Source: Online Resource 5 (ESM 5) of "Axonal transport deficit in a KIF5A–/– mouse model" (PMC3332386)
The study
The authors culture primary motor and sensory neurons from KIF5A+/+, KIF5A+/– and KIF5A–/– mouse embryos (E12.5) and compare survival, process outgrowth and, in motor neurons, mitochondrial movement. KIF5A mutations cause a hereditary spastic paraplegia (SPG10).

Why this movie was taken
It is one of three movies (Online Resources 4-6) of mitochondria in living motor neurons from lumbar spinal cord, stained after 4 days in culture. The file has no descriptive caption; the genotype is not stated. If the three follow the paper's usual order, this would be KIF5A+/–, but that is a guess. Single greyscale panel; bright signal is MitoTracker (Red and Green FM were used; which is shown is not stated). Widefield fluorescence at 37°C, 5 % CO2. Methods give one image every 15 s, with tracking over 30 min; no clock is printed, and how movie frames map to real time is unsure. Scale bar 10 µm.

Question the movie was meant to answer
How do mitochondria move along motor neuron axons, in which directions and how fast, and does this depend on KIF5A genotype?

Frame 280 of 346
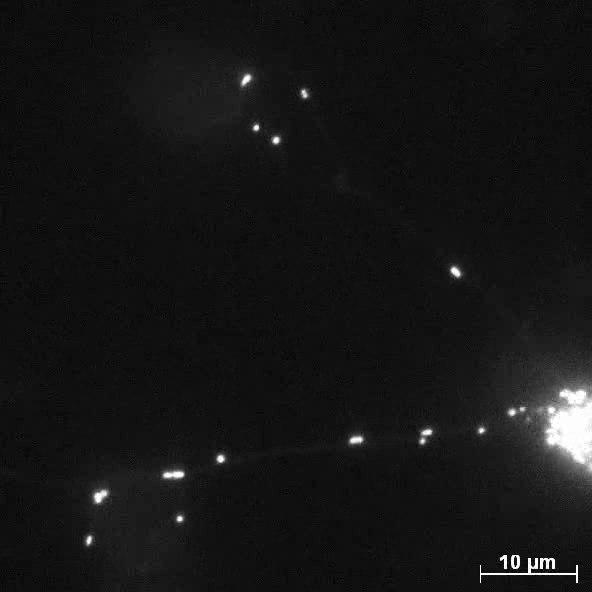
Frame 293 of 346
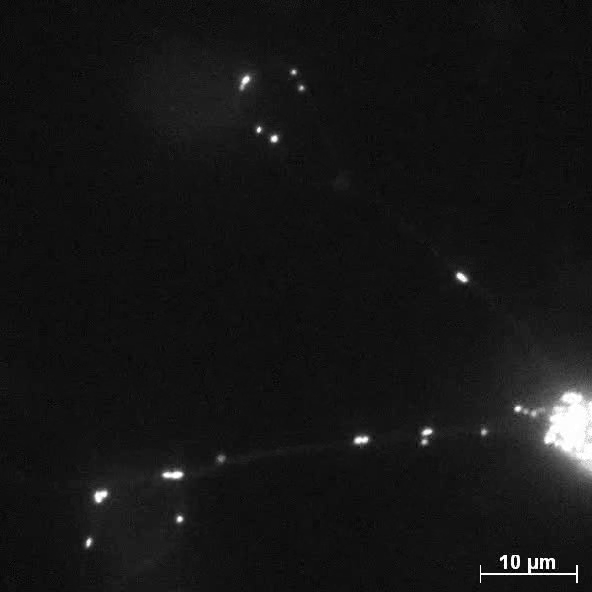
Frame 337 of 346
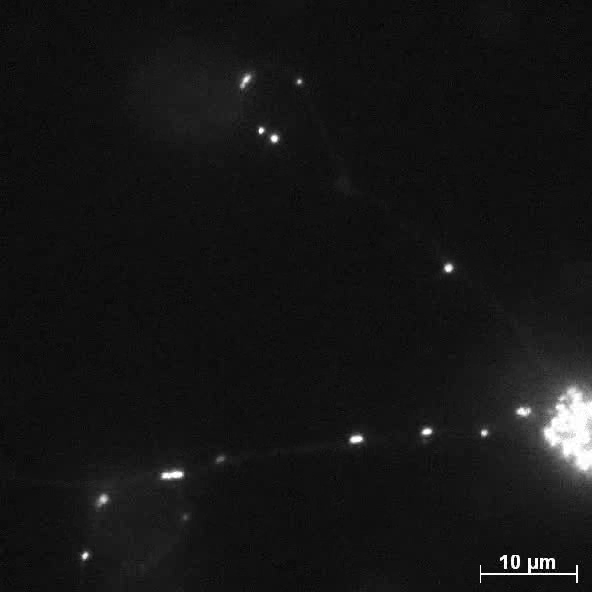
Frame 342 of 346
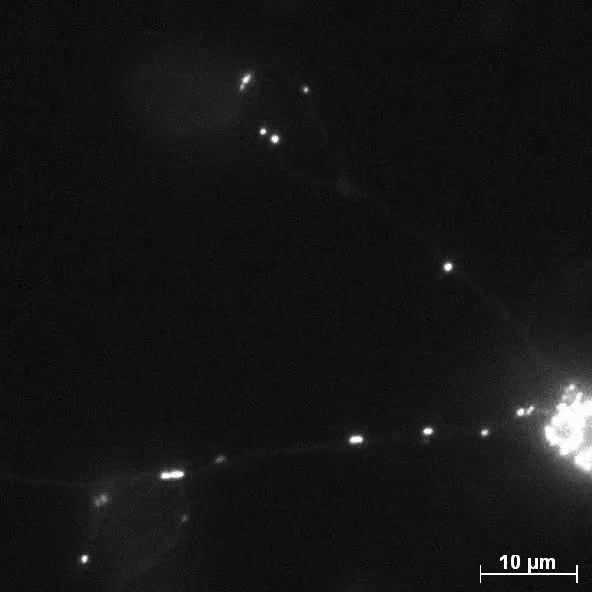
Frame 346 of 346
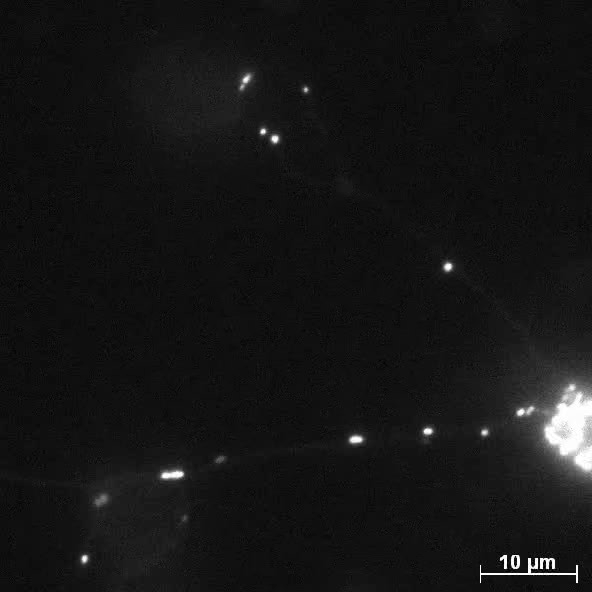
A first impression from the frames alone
Late signal loss hits single mitochondria one after another, only in the main-process territory, while the oblique process keeps its signal. Seen: between frames 286 and 296 the dot inward of the distal rod and the dimmer side-by-side partner fade. By 316 the lone distal dot fades, and from 326 the bent mitochondrion dims. Neighbours a micrometre or so away stay bright, and no clear equivalent occurs among the loop dots. The first three are small and had been nearly stationary for a long time. Uniform bleaching would dim everything together. Inference: each organelle loses membrane potential or dye independently, and small, isolated, unfused units may be more vulnerable. If so, the two processes differ in mitochondrial health, not only in traffic. The sample is only about four organelles, and a slight focal tilt across the field is still possible.

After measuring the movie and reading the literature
Single mitochondria suddenly lose dye late in movie
Near the end of one recording of one nerve cell, three of fourteen followed mitochondria lose most of their dye from one image to the next and two more dim in part, while close neighbours stay bright; light damage from imaging is a likely but untested cause.

What could not be tested comes first: the movie has one channel, no stated dye or genotype, and one light dose. So why dye is lost is inference.

Mitochondria hold MitoTracker because of their membrane potential, so sudden dye loss from one organelle can mean that its potential collapsed. The first reader saw four late losses, all in the main process. I followed 14 mitochondria from frame 280.

Three of 14 show a clear lasting loss in one image step: the dot inward of the distal rod (frame 289), the dim side-by-side partner (294) and the lone distal dot (313). Each falls by more than half to two thirds and leaves a stable residue. Neighbours stay bright, which excludes uniform bleaching. A whole-movie detector finds these three, all late; its five reversed-time hits all lie before frame 130. Focus could be tested properly only for the lone dot, which does not broaden enough to explain its loss.

Two of 14 change in part. The bent mitochondrion halves at frame 323, partly recovers, and drops again at 342; it also moves at the first drop. The loop rod in the oblique territory loses about 30 % at frame 318, with one half dim and the other bright, and the pattern then changes. Overlapping units could do this. It removes the claim that only the main process is affected: 4 of 9 versus 1 of 5, p=0.58.

Neither of the two other movies shows a clear case. Two of their three weak candidates were not inspected, and partial dimming would escape the detector.

Light-induced depolarisation or permeability transition is my leading explanation, at about 50 %. Lateness, single steps, residue and partial recovery fit. Against it, ESM6 dims overall without such steps, and the diffuse shaft signal rises before the first loss in one stretch and not in another, so dye release is not shown. Spontaneous flicker and vertical movement of single organelles remain; a loop dot near frame 193 looks like the latter.

The paper reports number, length and velocity (Fig. 5), and no dimming in the text I read. The kind of event is known. The nearest opened paper shows camera illumination of TMRM causing abrupt local depolarisation in myotubes; MitoTracker Red photosensitisation and fluctuating single mitochondria in cultured neurons are also in print. What remains is a caution for one cell: late stationary organelles in this movie may be light-damaged.

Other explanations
Spontaneous depolarisation or flicker without light damage, about 22 %. For: D and L1 change back in part; 0 of 2 other movies under the same stated protocol show it. Against: A, B and C do not recover in 33-57 frames (about 7-12 images); all events late. Not separable from light-induced events here.
Local focus or vertical movement of each organelle, about 18 %. For: L3 near frames 192-197 dims with a broader spot and recovers, so this does happen in the movie; D and L1 change position or shape at the step; A elongates; B's width is untested. Against: C keeps its width while its fitted volume falls by about two thirds; neighbours stay bright; drops are not simultaneous, as a field tilt would make them.
Fission or departure of a bright part, or overlap of two units, about 7 %. For: B lies against G; L1 and D are two-part. Against: A and C are isolated and no new bright spot appears beside them.
Uniform bleaching alone, about 1 %: cannot give one-step losses beside stable neighbours; L2 and L3 hold.
Compression or display scaling, about 2 %: steps coincide with a new source image and last for several images; within one image values vary by a few percent, up to about 20 % for the faintest.
Process-specific mitochondrial health (an add-on claim): not supported, 4 of 9 versus 1 of 5, p=0.58.

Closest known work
Nearest: PMC4244163 (passages read). Widefield TMRM with 300 ms illumination gives local depolarisations and repolarisations attributed to permeability transition and reduced by cyclosporin A. Same: abrupt local dye loss, partial reversal, camera exposures of similar length. Differs: myotubes, TMRM, images every 2 s.
PMC6009383 (opened, abstract only): light on MitoTracker Red CMXRos leads to loss of mitochondrial potential in human 143B cells. Differs: laser, partial irradiation, the reported loss is in non-irradiated mitochondria.
PMC3587568 (passages read): individual mitochondria fluctuate in cultured hippocampal neurons with TMRM; uncoupling releases dye to the cytosol. Differs: reversible dye, other neurons.
PMC6160719 (passages read): photo-toxic damage leaves axonal mitochondria depolarised, fragmented, immobile. Differs: deliberate regional illumination in vivo.
PMC11853634 (passages read): red mitochondrial dyes, not Green FM, give a light-induced shape change in fibroblasts; cites Minamikawa 1999 on MitoTracker Red photosensitisation (not opened).
PMC8278022 (passages read): unsynchronised transient depolarisations of isolated mitochondria.
PMC9983700, PMC8947766 (not opened): Kif5a and mitochondrial transport.
Left as new: only that it occurs in this motor neuron movie; no new kind of event.

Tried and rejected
First tracker run failed on a coding error. Long backward tracks jumped between organelles (A before frame 82, F, I, O, merged B/G), so early values were not used; B after frame 294 was captured by G and was taken from a fixed window instead. First oblique-shaft and branch-triangle positions were misplaced and re-measured. Automatic image-change detection failed for ESM4 and was incomplete for ESM6. An early idea that the branch-point dot lost its dye near frame 165 was dropped: it moves outward. Frame-303 dips of O and I recover and were not counted. Several fits (B, L3) failed. A main-versus-oblique difference was tested and not supported.

